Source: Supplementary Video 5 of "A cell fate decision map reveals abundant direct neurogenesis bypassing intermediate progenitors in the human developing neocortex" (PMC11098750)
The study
The authors film GFP-labelled cells in slices of human fetal cortex and of cerebral organoids grown from human iPS cells. They then fix and stain the same slices for SOX2 (radial glia), EOMES (intermediate progenitors) and NEUN (neurons), and match each filmed cell to its stained image to assign its fate.

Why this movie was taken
It is an example of the live part of this live/fixed matching, for a putative neuron rather than a dividing progenitor. The slice is from a cerebral organoid; no drug treatment is mentioned. One greyscale panel shows GFP delivered by a retrovirus, which marks infected cells and does not itself report cell type; the fate stains are not in the movie. According to the methods, slices were filmed on a spinning disk microscope with a 20x objective, and frames are maximum projections of stacks 80-100 µm deep. The printed clock runs from 31:45 to 46:15, read as hours:minutes; frames are about 15 min apart (inferred from the clock and frame count). Scale bar 20 µm. The paper does not state the orientation of the crop.

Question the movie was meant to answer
How do the shape and position of the labelled cells change over time, if at all, before the slice is fixed?

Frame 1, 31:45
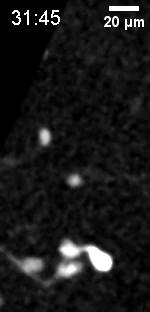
The GFP-labelled cells belong to a cerebral organoid slice, where radial glia divide to renew themselves and to produce intermediate progenitors and neurons. In developing cortex, newborn neurons stop dividing, extend and retract processes, and often pass through a multipolar stage before migrating. A retrovirus of the classic type integrates only when a cell passes through mitosis, so these cells were probably dividing at infection or descend from ones that were. Daughters inherit GFP, so neighbours may be siblings, but the label gives neither lineage nor fate. The filming asks whether a cell divides, moves or remodels before SOX2, EOMES and NEUN staining assigns its identity.

At this point a small cluster holds four labelled cells, none visibly rounded into an obvious mitotic pair. The brightest has a pear-shaped soma that tapers into a short, thick process reaching an adjacent cell; in a projection this deep, that contact could be mere overlap. The cell below that neighbour gives off a thin process, which seems to run on past the dimmest cell, though its owner is uncertain. Two compact cells lie apart and look almost bare, but each has a very faint thread: one leaves the base of the upper cell, and another runs sideways from the lower cell. The tapered shape would suit a young neuron, but also a progenitor, and one frame cannot show migration.

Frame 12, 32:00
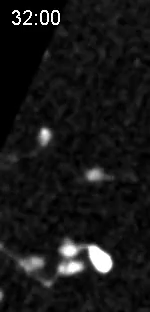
The lower of the two isolated cells has probably jumped forward by nucleokinesis, in which a migrating neuron hauls its nucleus and soma into a leading process. If this is the same cell, its soma shifted about 14 µm in 15 minutes while the other isolated cell and the cluster stayed almost in place, so slice drift cannot explain it. It moved along the faint thread that lay beside it at 31:45, so a leading process was probably in place before the soma moved. The soma is now elongated, with a brighter stretch of process pointing the way it moved. In other work, dynein and microtubules pull the nucleus forward and actomyosin squeezes it from behind, giving such bursts between pauses (PMC5532600). A progenitor's somal translocation before division is an alternative, but no rounding or division is seen yet.

In the cluster, the link between the brightest cell and its neighbour has thinned, perhaps as its process narrows or partly retracts. The upper isolated cell keeps its faint basal process and has not moved.

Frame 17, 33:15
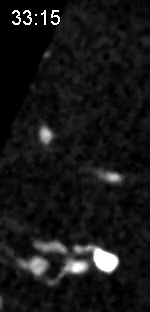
The cluster cell beside the brightest neighbour has probably switched from a compact, paused state to rapid movement. For an hour it stayed rounded, while a small knob above it, perhaps a short-lived protrusion, came and went. Within the last 15 minutes a dimmer, stretched body appeared on the side away from the brightest cell, where the round soma had been no longer. If this is the same cell, its cytoskeleton drew soma and GFP into a longer shape. No daughter pair appeared, so the rounding gives no sign of mitosis, although a different cell coming into view is possible.

The brightest cell's process stayed behind with a free end, so it belongs to that cell and has not retracted as I suggested earlier.

The lower isolated cell stretched forward, jumped again between 32:15 and 32:30, then nearly stopped, trailing a faint process. This second burst and pause strengthens the case for saltatory neuronal migration, though NEUN must settle its fate.

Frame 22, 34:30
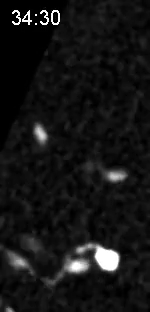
The dimmest cluster cell has probably now translocated its soma too, but in a glide rather than a jump. It was round at 33:15, turned angular over the next half hour, then became a spindle and advanced about a soma length along the process already extending ahead of it. Cluster neighbours stayed in place, so this is the cell's own movement. That process therefore probably belongs to this cell, rather than passing by it. A thin tail lengthened behind its soma toward the bend in its neighbour's process, which held its position; the two may touch or merely overlap.

The cell that stretched away earlier has drawn its rear in and become compact again slightly farther on, consistent with a pause after movement. Its uneven fading probably reflects depth rather than GFP loss.

The lower isolated cell remains almost stalled, while the upper one has narrowed and crept slightly. The brightest cell keeps its free-ended process without advancing, and no division appears.

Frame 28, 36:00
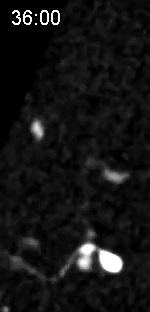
The brightest cell is probably gathering cytoplasm into a swelling along its process. The process tip thickened steadily from about 35:00, then stood out as a compact knob as the neck to the soma thinned sharply in the last 15 minutes. In other migrating neurons, a dilation ahead of the nucleus often precedes nucleokinesis (PMC5532600), but this soma has not followed; it has edged slightly away from the knob. A separate cell body overlapping the process is also possible. A fine, faint thread rose from this spot at 35:00–35:15, before a short, blunter protrusion stood out at its base from 35:45. It could be a branch of the brightest cell's process or a leading process sent out by the neighbour beneath.

That neighbour shortened and became compact. Together they now resemble two daughters, but the knob grew within an existing process, so this is not good evidence of division.

The long, bent process now runs up to the knob, so the end I called free, and my assignment of that process to the gliding cell, are doubtful. The gliding cell has dimmed and stalled, the lower isolated cell remains paused, and the upper one crept slightly. The cell that stretched away at 33:15 stays compact and creeps on.

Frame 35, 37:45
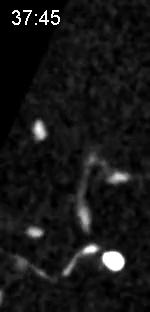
The cell below the knob has probably migrated past it by nucleokinesis, with its leading process going first. A faint strand stood out above the knob by 36:15 and strengthened steadily. The soma below then shrank from view as a stretched body emerged above, mostly between 37:00 and 37:30. By 37:45 it was a spindle, about 33 µm or two to three compact soma widths from its start. Dynein pulling and actomyosin squeezing would fit, though GFP shows neither. The thread and protrusion above the knob at 35:00–36:00 were therefore probably this cell's leading process.

That process meets the end of the lower isolated cell's trailing process, so the two may share a route or merely overlap.

The knob stayed behind with the bent process as the brightest cell lost its taper and rounded. It slimmed from about 8 to 5 µm as the migrating cell cleared it, so part of its earlier bulk was probably that cell's own body or dilation overlapping the process. What remains could be a swelling of the process or a small bipolar cell. The brightest cell's rounding could reflect process retraction or preparation for mitosis; no division appears.

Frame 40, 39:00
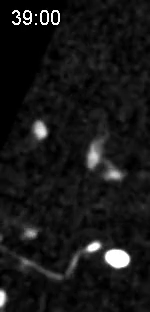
The cell that passed the knob is still migrating in steps, and its soma has now reached the thickening that marked the bend in its leading process at 37:45. It advanced quickly until 38:15, slowed almost to a halt while the thickening brightened, then covered the remaining gap between 38:45 and 39:00. The process shortened in front of the soma while its thickened part stayed put. That fits a cytoplasmic dilation formed ahead of the nucleus, which other work places before nucleokinesis, although overlap with the lower isolated cell's process could also brighten this spot.

A faint new leading process now reaches beyond the bend, away from the lower isolated cell, so my idea that the two share a route looks weaker past this point. The lower isolated cell has become triangular without advancing, probably remodelling its processes.

The knob has become more compact and its link to the bent process has thinned. The brightest cell is now slightly more oval but undivided, so its rounding at 37:45 has not yet led to mitosis.

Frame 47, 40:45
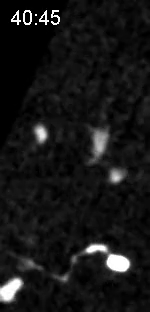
The knob and the brightest cell are probably renewing a connection. A short, faint protrusion appeared beside the brightest soma at 39:15, bridged the gap to the knob by 39:30 and brightened by 39:45. The knob then became a longer, curved body, while a bead stood out on the bent process at 40:00–40:15 and the process grew thinner and uneven. A bipolar cell sending cytoplasm into a new process would fit, but so would a branch from the brightest cell refilling the old connection, with the knob a swelling; overlap alone is also possible. The brightest cell remains undivided.

The migrating cell held its soma nearly still until 39:45, then glided about 8 µm in an hour, just over half a soma length, without a clear jump. Its front is now broad and two-cornered, perhaps branching, and a thin tail trails behind. The lower isolated cell drew in its process and became compact without advancing.

Another bright cell has moved in past the edge, mostly after 39:45, as an elongated body, so it is probably migrating too. The cell that stretched away at 33:15 has faded to an intermittent haze, and the formerly gliding cell remains only a faint swelling on the strand. Unrelated cells now dim together about every 45 minutes, so this flicker is mostly in the imaging; the lasting fade of the first is more likely a change of depth.

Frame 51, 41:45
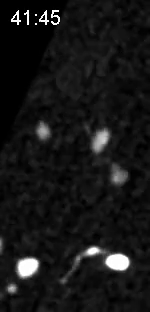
The newly arrived cell has probably completed a nucleokinesis step. Its front bulged and its body shortened as it crept about 8 µm, partly by emerging from the edge, until 41:30; in the last 15 minutes the soma moved a further 12 µm or so, most of a body length, and rounded up. A small GFP spot remains behind it, probably part of its trailing process; it is too small to suggest a sister from an ordinary division.

The bent process brightened along its length by 41:15 and thickened at the bend by 41:30. At 41:45 its stretch beyond the bend is not visible, the knob looks small and its link to the brightest cell looks thin, but other cells dim in the same frame. These losses are therefore poor evidence for retraction or for a real change in the knob. The formerly gliding cell is no longer distinct, but the arriving soma now covers its place and could hide it.

The earlier migrating cell paused, lost its tail and resolved its broad front into a compact soma with one faint side branch, consistent with choosing between leading branches. In cortical interneurons, such branching lets the cell sample guidance cues before the soma follows (PMC7642122). The brightest cell remains undivided.

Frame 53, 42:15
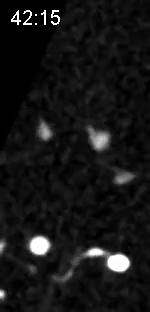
The newly arrived cell is still migrating, probably hauling its soma through a second burst straight after the first. It advanced about 17 µm, more than a soma diameter, in half an hour, faster after 42:00, and turned away from the bent process toward the three outlying cells. Short, faint protrusions fringed it at 42:00 but not at 42:15, when it was a smooth round body. It may have sampled directions before its cytoskeleton pulled the soma on, although the labelled cells also look dimmer in the later frame. Rounding before mitosis is possible, but it has not divided. The GFP spot left behind it lies farther back, at the edge, so it has not been reeled in and may be a detached piece of trailing process.

The moving soma has uncovered no compact body, only a faint spot on a thin strand from the cell at the edge, so it was not hiding the formerly gliding cell at its former brightness. The spot could be a process tip or the dimmed cell.

At 42:00 the bent process was traceable past its bend toward the passing soma, with the strand continuing on the far side, and its link to the brightest cell was clear. The process had therefore probably dimmed at 41:45 rather than retracted. Among the outlying cells, one filled its side branch without advancing, and its neighbour flattened into a spindle.

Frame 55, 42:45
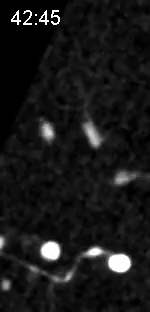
The newly arrived cell is still moving, but it has turned toward the knob and probably changed shape to do so. Its soma stretched obliquely by 42:30, then rounded again about half a diameter farther on, mostly in the last 15 minutes. Such reversible rounding without daughters suits pauses between pulls better than mitosis.

The bent process now runs unbroken to the cell at the edge. The spot I suggested might be a dimmed cell is more likely a varicosity on this strand. One long, axon-like process from the brightest cell through the knob would fit, as would two processes meeting. The whole stretch became visible within 15 minutes, but separate cells brightened in the same frame, so it was probably there already rather than newly grown or filled. A faint side thread also leaves the process near its bend, seen since 42:00, perhaps a thin branch.

The outlying cell with the side branch has narrowed into a rod along it, its rear barely moving, and a faint process now extends ahead. That branch has therefore probably become its leading process, the prelude to another step. Its spindle-shaped neighbour has extended a process away from it without advancing. The brightest cell remains undivided.

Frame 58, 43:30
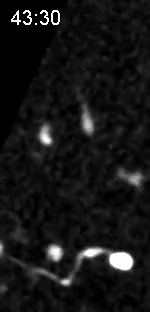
The rod-shaped outlying cell has probably taken the step its new process foreshadowed. Its soma moved up into that process mostly by 43:00, drew in a short rear point by 43:15, then nearly stalled, leaving a teardrop with a tapering front. Its spindle-shaped neighbour has done much the same: its bulk shifted about 8 µm by 43:30 into the process it had extended, leaving a faint remnant behind and a forked front, which may mean new branching.

The newly arrived cell stayed in place until 43:15, then edged toward the bent process. It has dimmed and looks smaller than at 42:45, although the other cells are again at their brighter phase, so neither bleaching nor the shared flicker is likely; movement in depth is more plausible. It has produced no daughters.

The strand beyond the bend nearly vanished at 43:00 and was continuous again by 43:30, but separate cells dimmed and brightened with it, so no loss or regrowth need have occurred. The bend sharpened to a bright corner after its inner arm straightened, possibly because it is tethered there under tension. The knob lengthened along the same process. The brightest cell, slightly more elongated, remains undivided.

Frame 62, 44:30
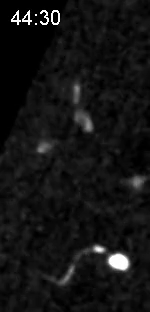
The rod-shaped outlying cell is probably preparing another step. Its leading process lengthened by 43:45 and became uneven while the soma stayed nearly still; by 44:30 the soma had stretched into a curved body, with a separate-looking rod ahead. Cytoplasm filling the process before the nucleus follows would fit; the faint gap makes a second cell possible. The fork-fronted cell drew in its rear and became triangular; it looks more compact at 44:30, when all cells are dim. The third outlying cell shifted about 5 µm backward by 43:45 and then paused, so its movement is not strictly one-way.

The newly arrived cell faded to a haze after 43:30 and the cell at the edge disappeared. Neither recovered at 44:15, when the outlying cells and bent process were bright again, so their loss is not the shared flicker. Each probably left the imaged depth; I see no fragments to indicate death, but cannot exclude it.

The bent process kept its corner through 44:15. It looks smoother and fainter at 44:30, but in a generally dim frame this says little about tension. The knob has shortened toward the brightest cell since 44:15, probably more than the dimming explains. The brightest cell remains undivided.

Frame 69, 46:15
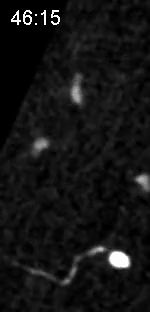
The foremost outlying cell has probably completed the step I anticipated by drawing its soma into its leading process. The soma compacted by 44:45 and stayed almost still until 45:00, jumped about 9 µm forward by 45:15, and occupied the rod's place by 45:45. Only one body remains, so the rod was probably a cytoplasm-filled process rather than a second cell. This is the order seen in other migrating cortical neurons, where a swelling extends first and the soma then moves into it (PMC7642122). A faint side branch at 45:45 was soon lost, and the cell then nearly stopped with a process ahead. The other two outlying cells reshaped with little advance.

The bent process is traceable far beyond its bend again and keeps its sharp corner. The newly arrived cell has not returned in the brighter frames; it may have moved out of depth alone, though death is not excluded. The knob has smoothed into the process, favouring a varicosity. The brightest cell ends filming rounded and undivided, consistent with a neuron, but only staining can assign fate.

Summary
In cortical tissue, progenitors divide to supply neurons, which stop dividing, probe with processes and migrate by pulling the soma into a leading process. The retroviral GFP marks cells that were probably dividing at infection, or their descendants, without giving fate. Several cells here behave like migrating young neurons. The lower isolated cell jumped between 31:45 and 32:30 along a faint process already ahead of it, then paused for hours. A cluster cell passed the knob at 37:00–37:45. Its soma then followed its process in jumps (39:00, 45:15) and shorter or slower advances (40:45, 43:00), ending roughly 115 µm away after about ten hours. Thickening ahead of its soma suggests that cytoplasm moved before the nucleus, as in nucleokinesis. Another cell entered mostly after 39:45, advanced and turned until 42:45, then faded after 43:30. The brightest cell instead exchanged its taper for a rounded soma beside a long, bent process. It shifted about 13 µm, but the bend shifted similarly, so much of that could be local tissue movement. I saw no clear division. From about 39:30 all cells dim together roughly every 45 minutes, so brief disappearances of thin processes are not evidence of retraction.

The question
The movie clearly shows that labelled cells change shape and position before fixation, but differently from cell to cell. The migrating cluster cell travels far and alternates between compact and elongated forms (36:00–37:45, 40:45, 42:45, 46:15). The lower isolated cell moves early, then mostly remodels, with one further shift of about 8 µm by 43:30 (31:45, 34:30, 46:15). The brightest cell rounds and stays beside its process (31:45, 40:45, 46:15). The answer is partial for a particular putative neuron, because the intended cell is not marked. In this study's organoid movie of a putative intermediate progenitor, the cell rounds up and leaves two bodies that separate; no cell here does so. Absence of division and saltatory movement fit a neuron, but only the SOX2, EOMES and NEUN stains can assign fate. Crossing cells and depth changes make some tracks provisional.

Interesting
1. The bent process lasted while its knob swelled, lengthened and smoothed away. Part of the early swelling was probably the migrating cell passing over it. It may be a growing axon with a varicosity, but its owner is uncertain, and a gap separates it from the brightest soma at 46:15. Confidence is low to moderate. Sparse two-colour membrane labelling and TAU/MAP2 staining would test this.

2. The long-range migrant's leading process thickened before its soma arrived (39:00, 44:30–45:45), and a side branch became its leading process (42:15–42:45). Branch choice may steer it, with the dilation preparing nucleokinesis. Confidence is moderate. In other cortical neurons, loss of dynein or Lis1 slows migration but spares the dilation (PMC5532600). With nuclear and centrosome reporters, dynein inhibition should therefore leave the thickening while the soma lags.

3. The arriving cell crossed the cluster, turned, rounded and faded to a haze by 44:15, when other cells were at their bright phase. It may have migrated out of depth or died. Confidence in either is low. Deeper stacks kept in three dimensions, with a live caspase reporter, would separate them.

